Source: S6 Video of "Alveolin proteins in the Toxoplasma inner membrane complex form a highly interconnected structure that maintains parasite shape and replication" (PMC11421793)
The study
The authors knock out IMC6, an alveolin protein of the cytoskeletal network under the membrane sacs of the inner membrane complex, in Toxoplasma gondii, and test parasite shape, motility, invasion and replication. They also map which proteins IMC6 contacts.

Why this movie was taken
It is one of three close-up views of Δimc6 (knockout) parasites in the 3D motility assay; other videos show wild-type and complemented parasites. Extracellular parasites, released from host cells by syringe, are mixed into a Matrigel-based gel and filmed live. This close-up appears to be the brightfield imaging described in the methods (60X objective, stacks of 21 slices 1 µm apart, 40 ms per slice); grey only, no fluorescent marker visible. Whether each frame is one slice or a projection is not stated. Single panel with black side borders. The printed clock runs from 0:00:00.000 to 0:01:39.975 over 120 frames, about 0.84 s apart. Scale bar 10 µm.

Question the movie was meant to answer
Does a parasite without IMC6 move through the 3D gel, and if so, how, and along what kind of path?

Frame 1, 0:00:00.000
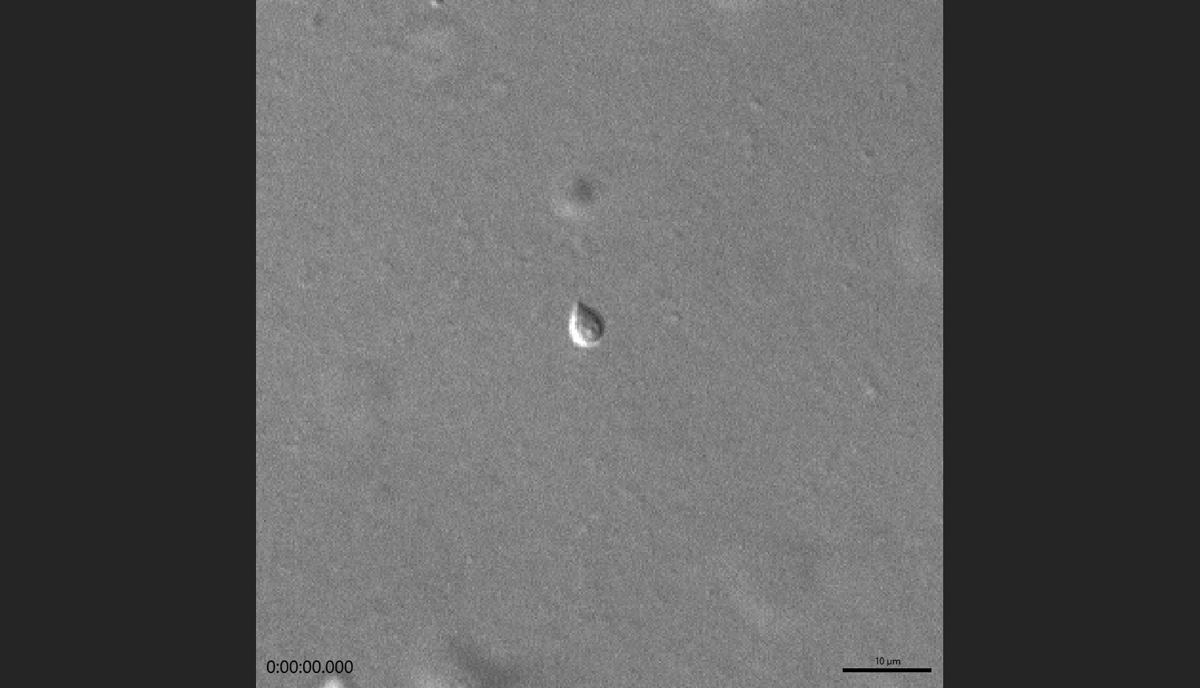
This extracellular Toxoplasma tachyzoite lacks IMC6, part of the alveolin meshwork lining the cytoplasmic side of the flattened sacs beneath its plasma membrane. That meshwork, together with the subpellicular microtubules running back from the apical end, normally helps hold the cell as a slim crescent about 7 µm long and 2-3 µm wide. The same cortex anchors the glideosome: in the standard model, myosin A, tethered to the membrane sacs, drives actin filaments rearward, and the actin is coupled to adhesins gripping the matrix, so the cell moves forward without cilia or pseudopods. In 3D gels, wild-type parasites typically follow corkscrew paths, attributed to their curved, chiral body. The experiment asks whether a cell with a compromised cortex can still move, and whether it can still corkscrew.

Here the parasite is a teardrop, roughly 5 µm long and 4 µm wide, with one pointed end, probably apical, and a swollen opposite end holding a granular or vesicular body. The shape fits a weakened cortex that lets the cell round up, although tilt in the gel could foreshorten it. The retained point suggests that polarity persists. A single frame cannot show whether it is gliding; the blurred body nearby is probably another parasite or debris out of focus.

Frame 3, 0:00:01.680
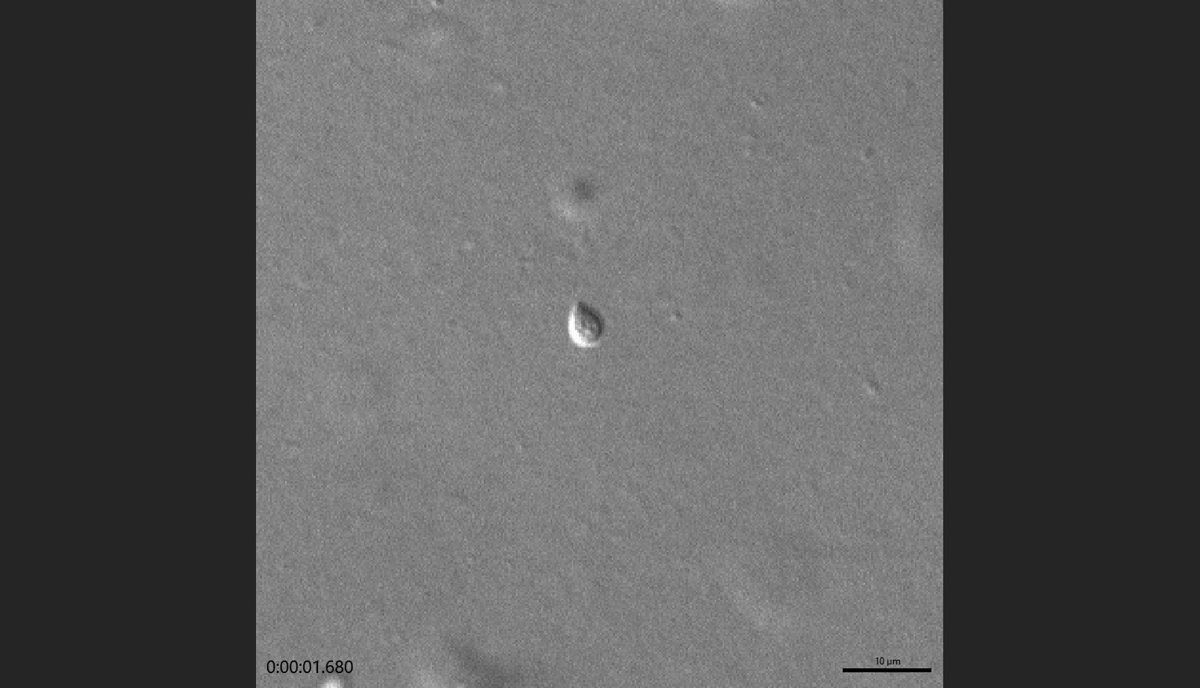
The knockout parasite has not travelled: over 1.7 s both its pointed end and its rounded end stay in place to within a fraction of a micrometre. Wild-type tachyzoites moving in Matrigel average about 0.6 µm/s, with peaks near 2 µm/s (PMC3906025), so a steadily gliding cell would have covered about 1 µm, enough to see. Parasites of any genotype also pause, however, so this does not yet show a motility defect.

The granules in the swollen end look slightly rearranged, but the cell differs from its starting view no more than one moment differs from the next. Its outline and tip are essentially unchanged, so there is no evidence yet of a roll, a tilt or an engaged motor; small organelle movements or image noise would explain the difference.

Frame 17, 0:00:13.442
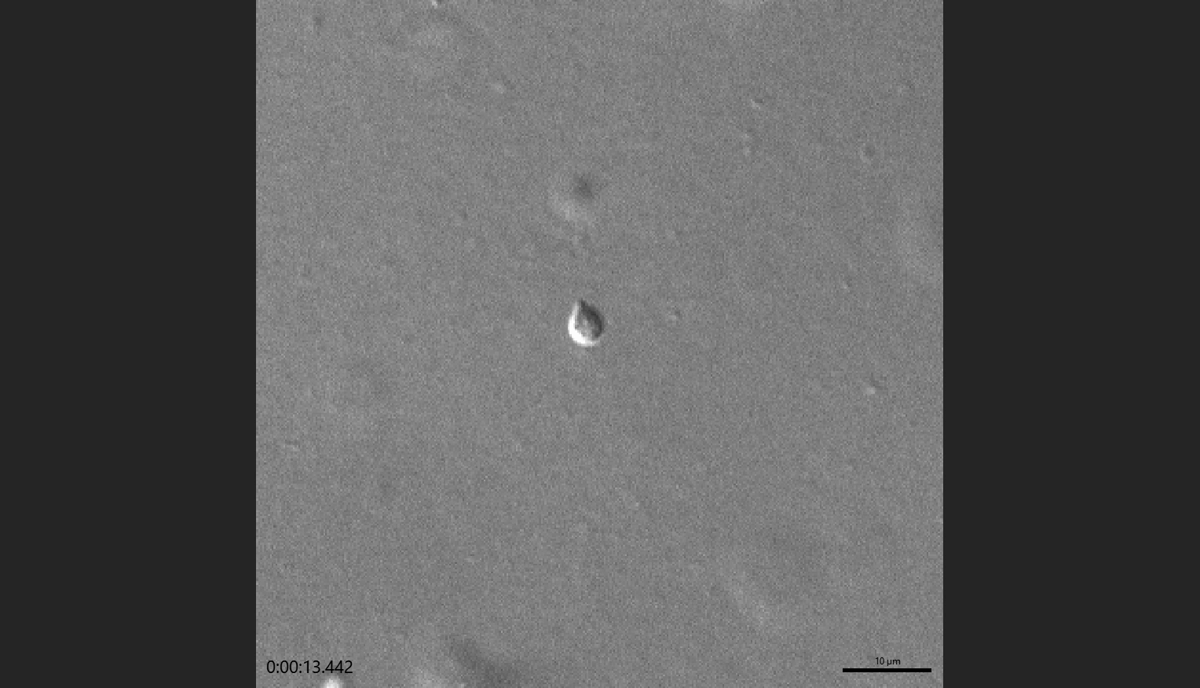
The knockout parasite is still not gliding: over nearly 12 s its rounded end stays put, and the cell keeps the same orientation and focus. A tachyzoite moving at the mean wild-type speed would have covered about 7 µm, more than one body length, so this is a real pause or stall rather than slow progress. Travel along the viewing axis is unlikely, though a projection could hide some of it.

The pointed end does change, fairly abruptly at about 9-11 s. It is drawn into a narrower tip with a slight shoulder behind it and the profile becomes more symmetric, while the swollen rear keeps its width. Conoid extrusion, a calcium-triggered step associated with motility, could sharpen an apical end this way, but the change is only a few tenths of a micrometre, and a slight tilt or roll could also produce it. The granules have become less distinct without circling the cell axis, so they give no direct sign of rotation.

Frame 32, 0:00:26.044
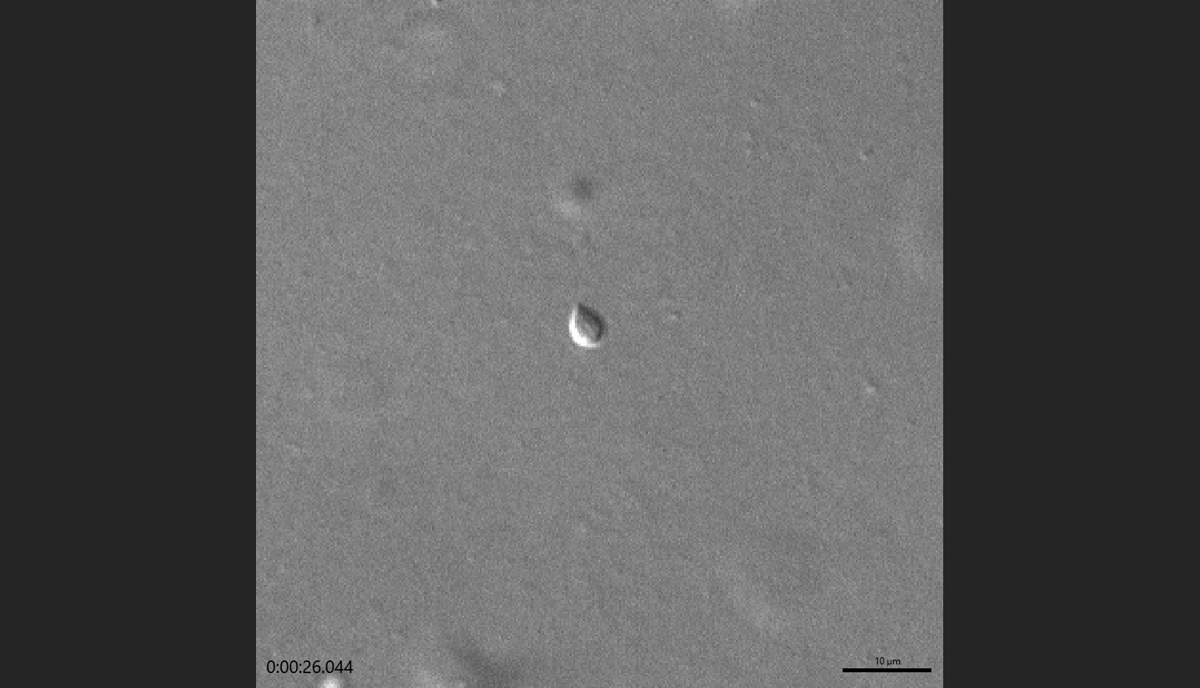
The knockout parasite still makes no net advance, but it has probably rolled or flexed in place. It keeps its more symmetric teardrop with the narrow tip until about 17.6 s. By 20.2 s one flank is straighter, the other bulges, and the tip sits over the straight side, with a recoil of only about 0.2 µm; this lopsided profile persists to 26 s. It largely restores the outline the cell had at the start, so the change looks like rocking back rather than the next part of a continuing turn. Granules reappear briefly, then give way to a smoother central streak. The nearby blurred body stays essentially put, so bulk movement of the gel is not the cause.

A partial roll one way and back, by a cell that keeps some body curvature, would expose such profiles. Glideosome activity without enough directed traction could produce it, though cortical bending or passive tilting could too. Extrusion of the conoid followed by its retraction could account for the narrow tip coming and going, but not easily for the change in the flanks. No full turn or corkscrew has appeared.

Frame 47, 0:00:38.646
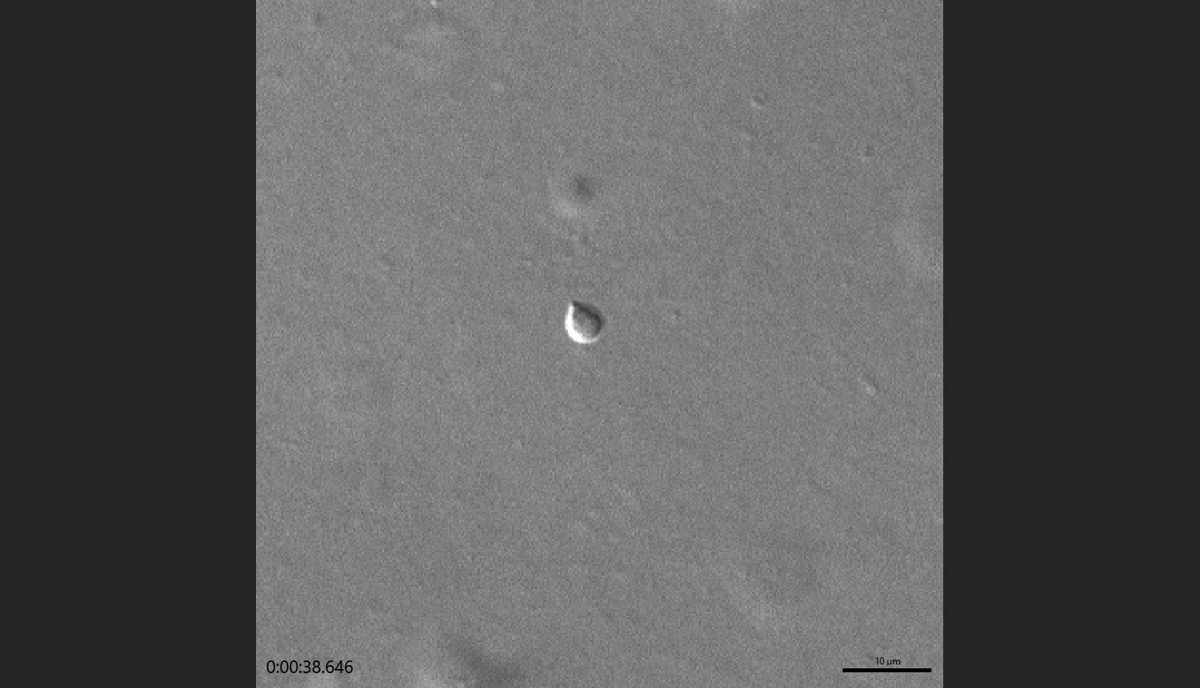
The knockout parasite has begun to shift, pointed end leading, which hints that its motor is engaging the gel. It holds still until about 32 s. Then the tip swings sideways, toward its straighter flank, by under 1 µm, and the rounded rear edges forward by roughly 0.4 µm over the next few seconds. The blurred neighbour stays essentially put, so gel drift does not explain this. At around 0.1 µm/s, the advance is far slower than typical wild-type gliding.

The cell also looks shorter and rounder, with a small beak-like tip set to one side and granules filling the broad body. Tilting out of the image plane as it turns would foreshorten it this way; a soft cortex yielding to motor force or gel resistance is the other possibility. Tip reorientation with slight advance would suit the start of a helical turn, but passive relaxation of the gel right around the cell remains possible, and no corkscrew path is visible yet.

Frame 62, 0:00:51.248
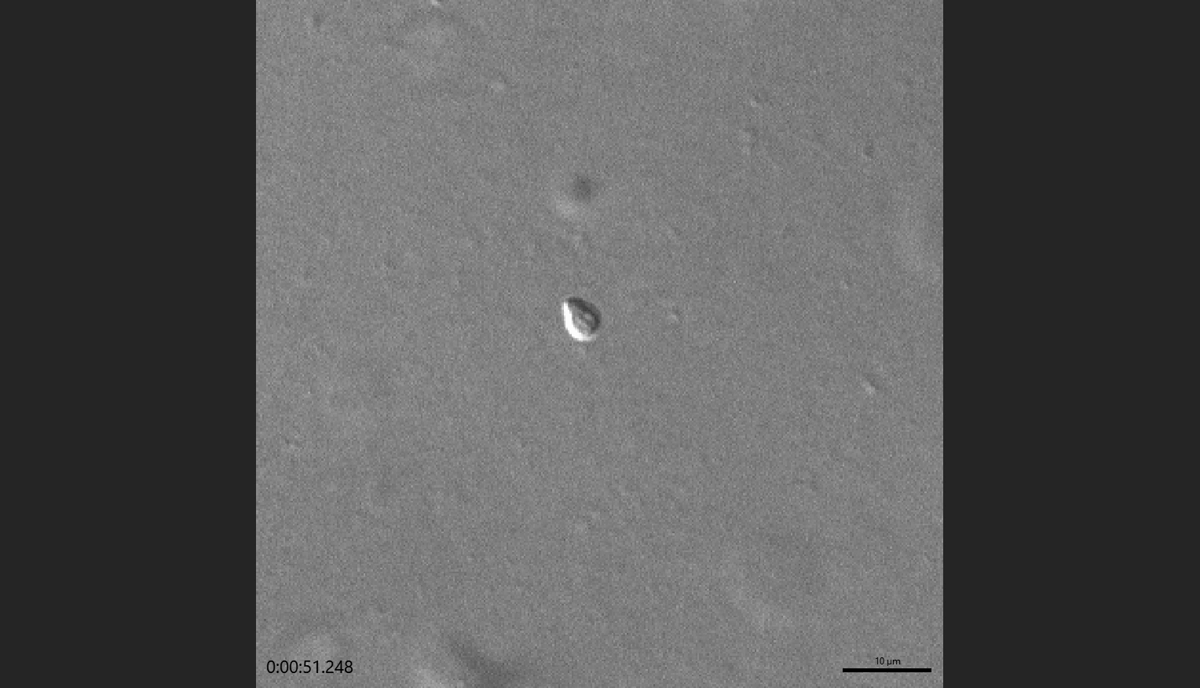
The knockout parasite is mostly turning in place, with very little forward movement. Its pointed end swings about 0.8 µm further to the same side as before, while the rounded rear edges forward only a few tenths of a micrometre. Most of the interval is slow creep, with one distinct step between about 43 and 45 s that makes up roughly a quarter to a third of the shift and is followed by a few seconds of near-stillness. The body's mean displacement is only about 0.04 µm/s, and the blurred neighbour does not follow.

By 51 s the cell looks slightly longer and narrower, with a blunter, more angular front and an oblong internal structure replacing the granules. Together these changes suit a partial roll or a tilt back toward the image plane, which would make foreshortening the better explanation for its earlier roundness; elastic recovery of a soft cortex could contribute. Intermittent motor force with poor traction, perhaps because the wide body wedges in the gel, would probably produce such creep-and-step pivoting. Local gel relaxation remains possible, and there is still no corkscrew path.

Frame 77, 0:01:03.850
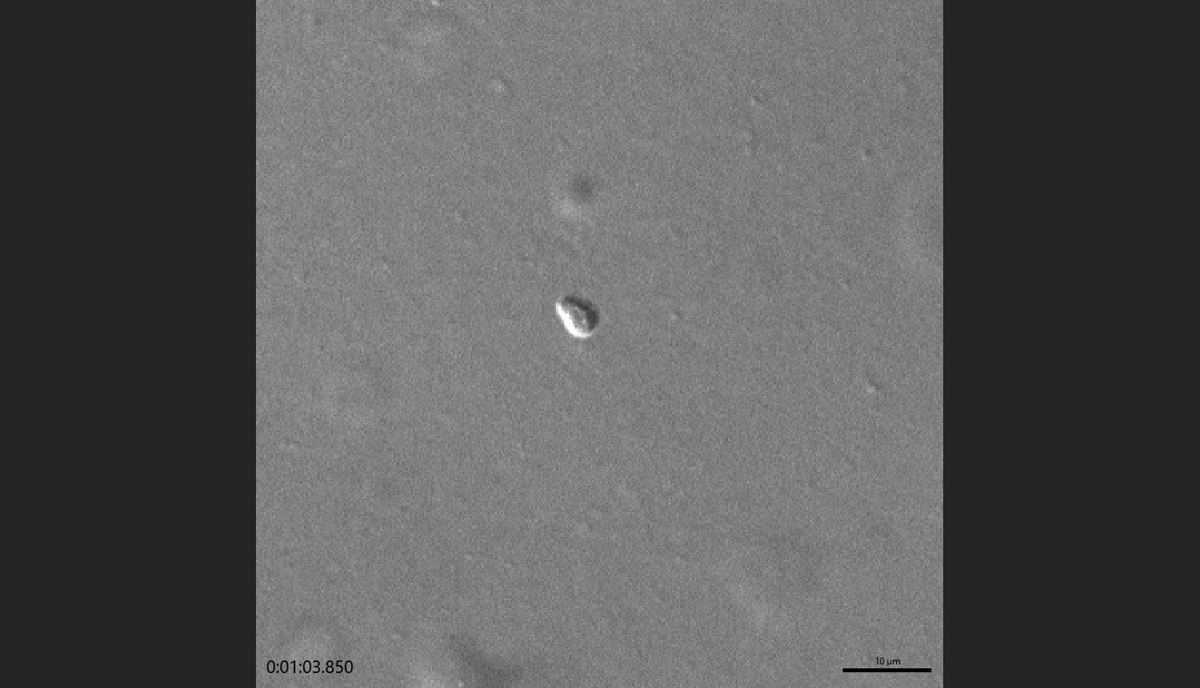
The knockout parasite keeps turning in the same direction, now as a slow creep rather than in steps. Over 12.6 s its pointed end swings sideways by about 0.8 µm, while the rounded rear follows by only 0.3-0.5 µm. The cell still pivots mainly around its wide rear, at an average of about 0.05 µm/s, and its neighbour stays put. Repeated turning in one direction makes random jiggling unlikely and favours weak but polarised motor force; slow local gel recoil is still possible.

From about 57 s the flank on the inside of the turn becomes slightly concave behind the tip, making the cell pear-shaped with a bent front. This could be residual crescent curvature brought into view by a roll, or a soft cortex flexing under load. In other work on wild-type cells, an apical adhesion holds while the body is pulled forward; here the tip moves more than the rear, so firm apical anchorage looks unlikely. No corkscrew path has formed.

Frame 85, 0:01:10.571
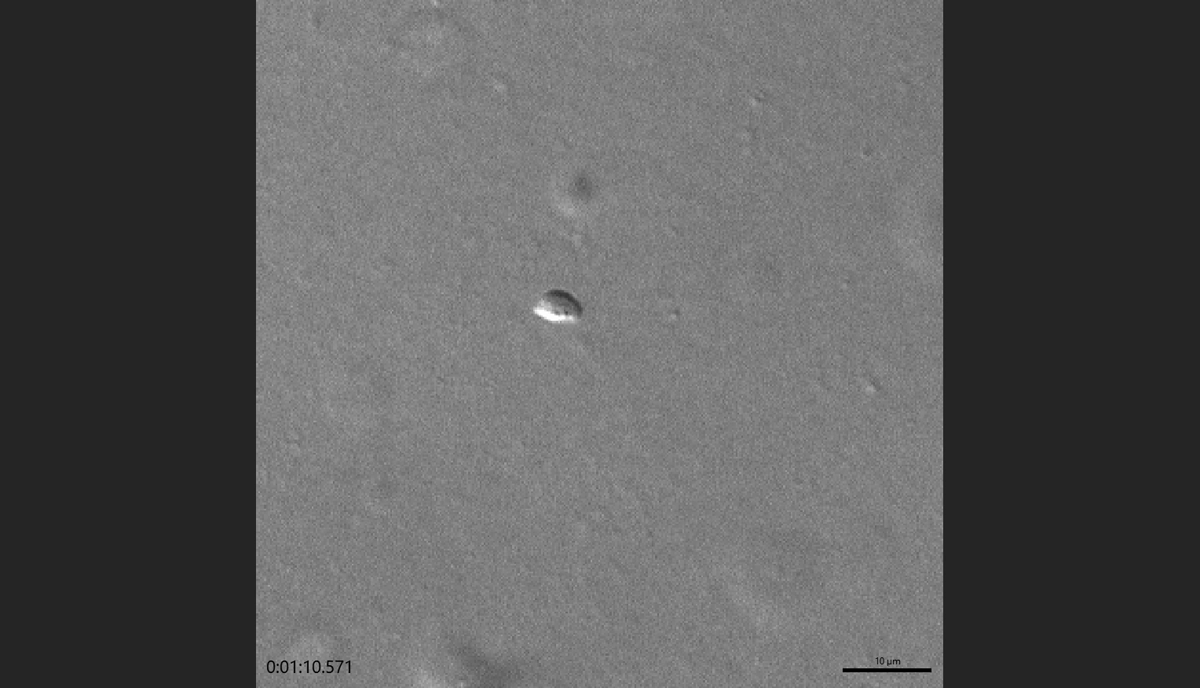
The knockout parasite has broken from its stall and now moves pointed end first, so loss of IMC6 has not abolished its ability to generate motile force. It barely shifts until about 68 s, then accelerates, advancing roughly 0.7 µm by 69.7 s and another 1.5 µm in the next 0.84 s. That last step, near 1.8 µm/s, is about three times the mean wild-type speed in Matrigel and close to the reported maximum of about 2 µm/s (PMC3906025). Such acceleration while the neighbour stays put makes slow gel recoil an unlikely driver, although a sudden release of tension in the gel could add to one step. The rear now travels almost as far as the tip, so this is translocation rather than pivoting; probably newly engaged adhesions let actin-myosin force pull the whole cell.

The parasite also turns about 40°, in the same direction as before. Its bent pear shape becomes a lopsided lens with one flat and one domed flank, suggesting a roll that exposes residual curvature, although a soft cortex deforming is possible. A turn with advance would suit the start of a helical path, but one step cannot establish a corkscrew.

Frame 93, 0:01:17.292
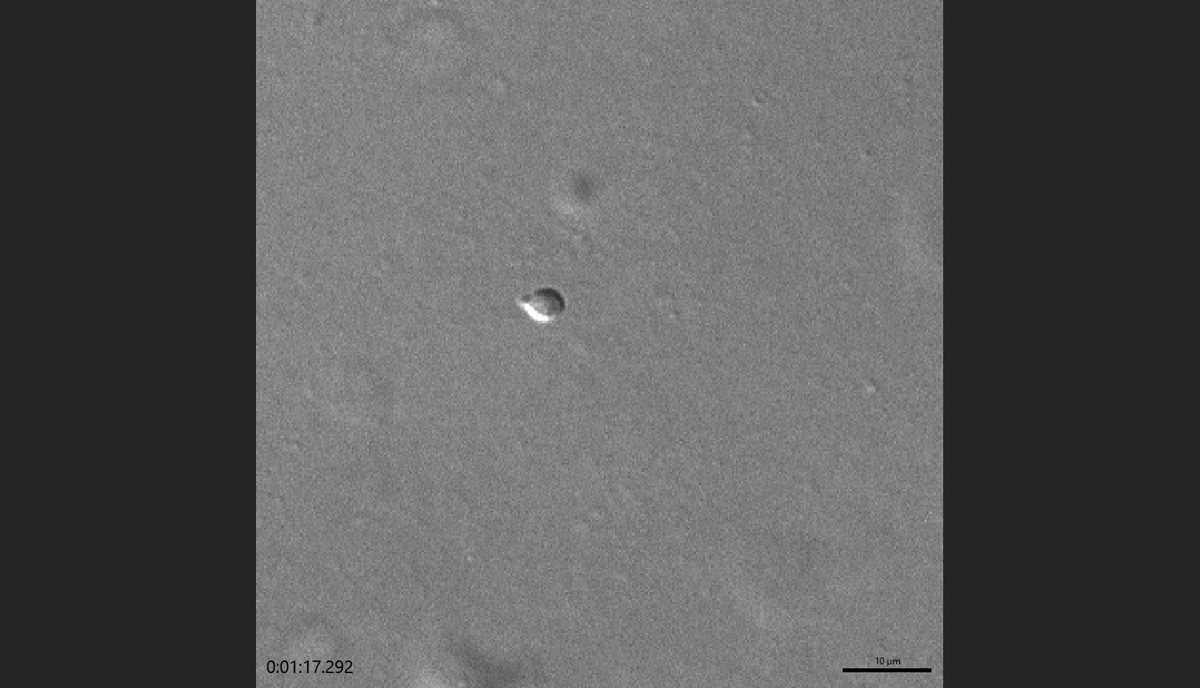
The knockout parasite keeps gliding pointed end first, but slows sharply after its burst. Tip and rear both advance about 1.8 µm in 6.7 s: roughly 0.5-0.6 µm/s for the first 1.7 s, then a little under 0.2 µm/s, with no full halt. The neighbour stays put. Advance that continues for several seconds after the burst points to a working motor, since a single release of stored gel tension should simply die away. Drag on the wide body, or adhesions engaging and slipping unevenly, could explain the slowing.

The lens becomes a round body with a narrow, beaked apical end by about 73 s, the flat flank now bulges, and the small internal spots fade. A beak was seen earlier, so a roll bringing it back into profile is plausible, though tilt or soft-cortex deformation could contribute. In other 3D work, wild-type parasites constrict while passing through a ring of attachment that stays fixed in the matrix (PMC9839348); here the neck advances with the tip, arguing against that. The earlier turn nearly stops, and the short, almost straight track shows no corkscrew.

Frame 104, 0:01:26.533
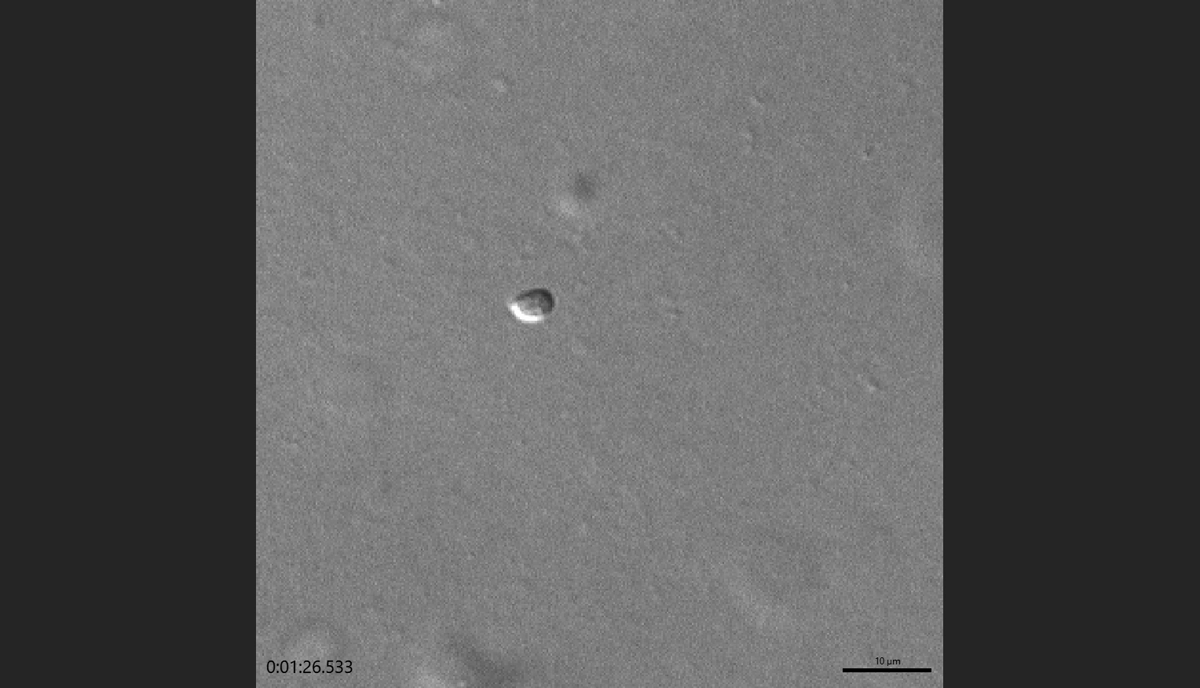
The knockout parasite is still advancing pointed end first, but it has slowed to a creep, so its motor seems to keep pulling while making little headway. Tip and rear each move about 1.0-1.2 µm over 9.2 s, averaging roughly 0.12 µm/s, somewhat below its speed at the end of the last interval and slowest at about 82-84 s; the neighbour stays put. Because both ends move together, this is translocation with little pivoting. Weak or slipping adhesion, or a wide body pressing through dense gel, could limit the speed; reduced motor activity is also possible.

The beak and its neck merge into a teardrop by about 82 s, then one flank straightens while the other stays domed and internal granules become clearer. The neck fades near the tip without passing rearward, further weakening the attachment-ring reading. The return of a lopsided profile, as at about 70 s, suits continued rolling or rocking of a slightly curved body, though cortical flexing could mimic it. The path remains nearly straight, with no sideways loop that would show a corkscrew.

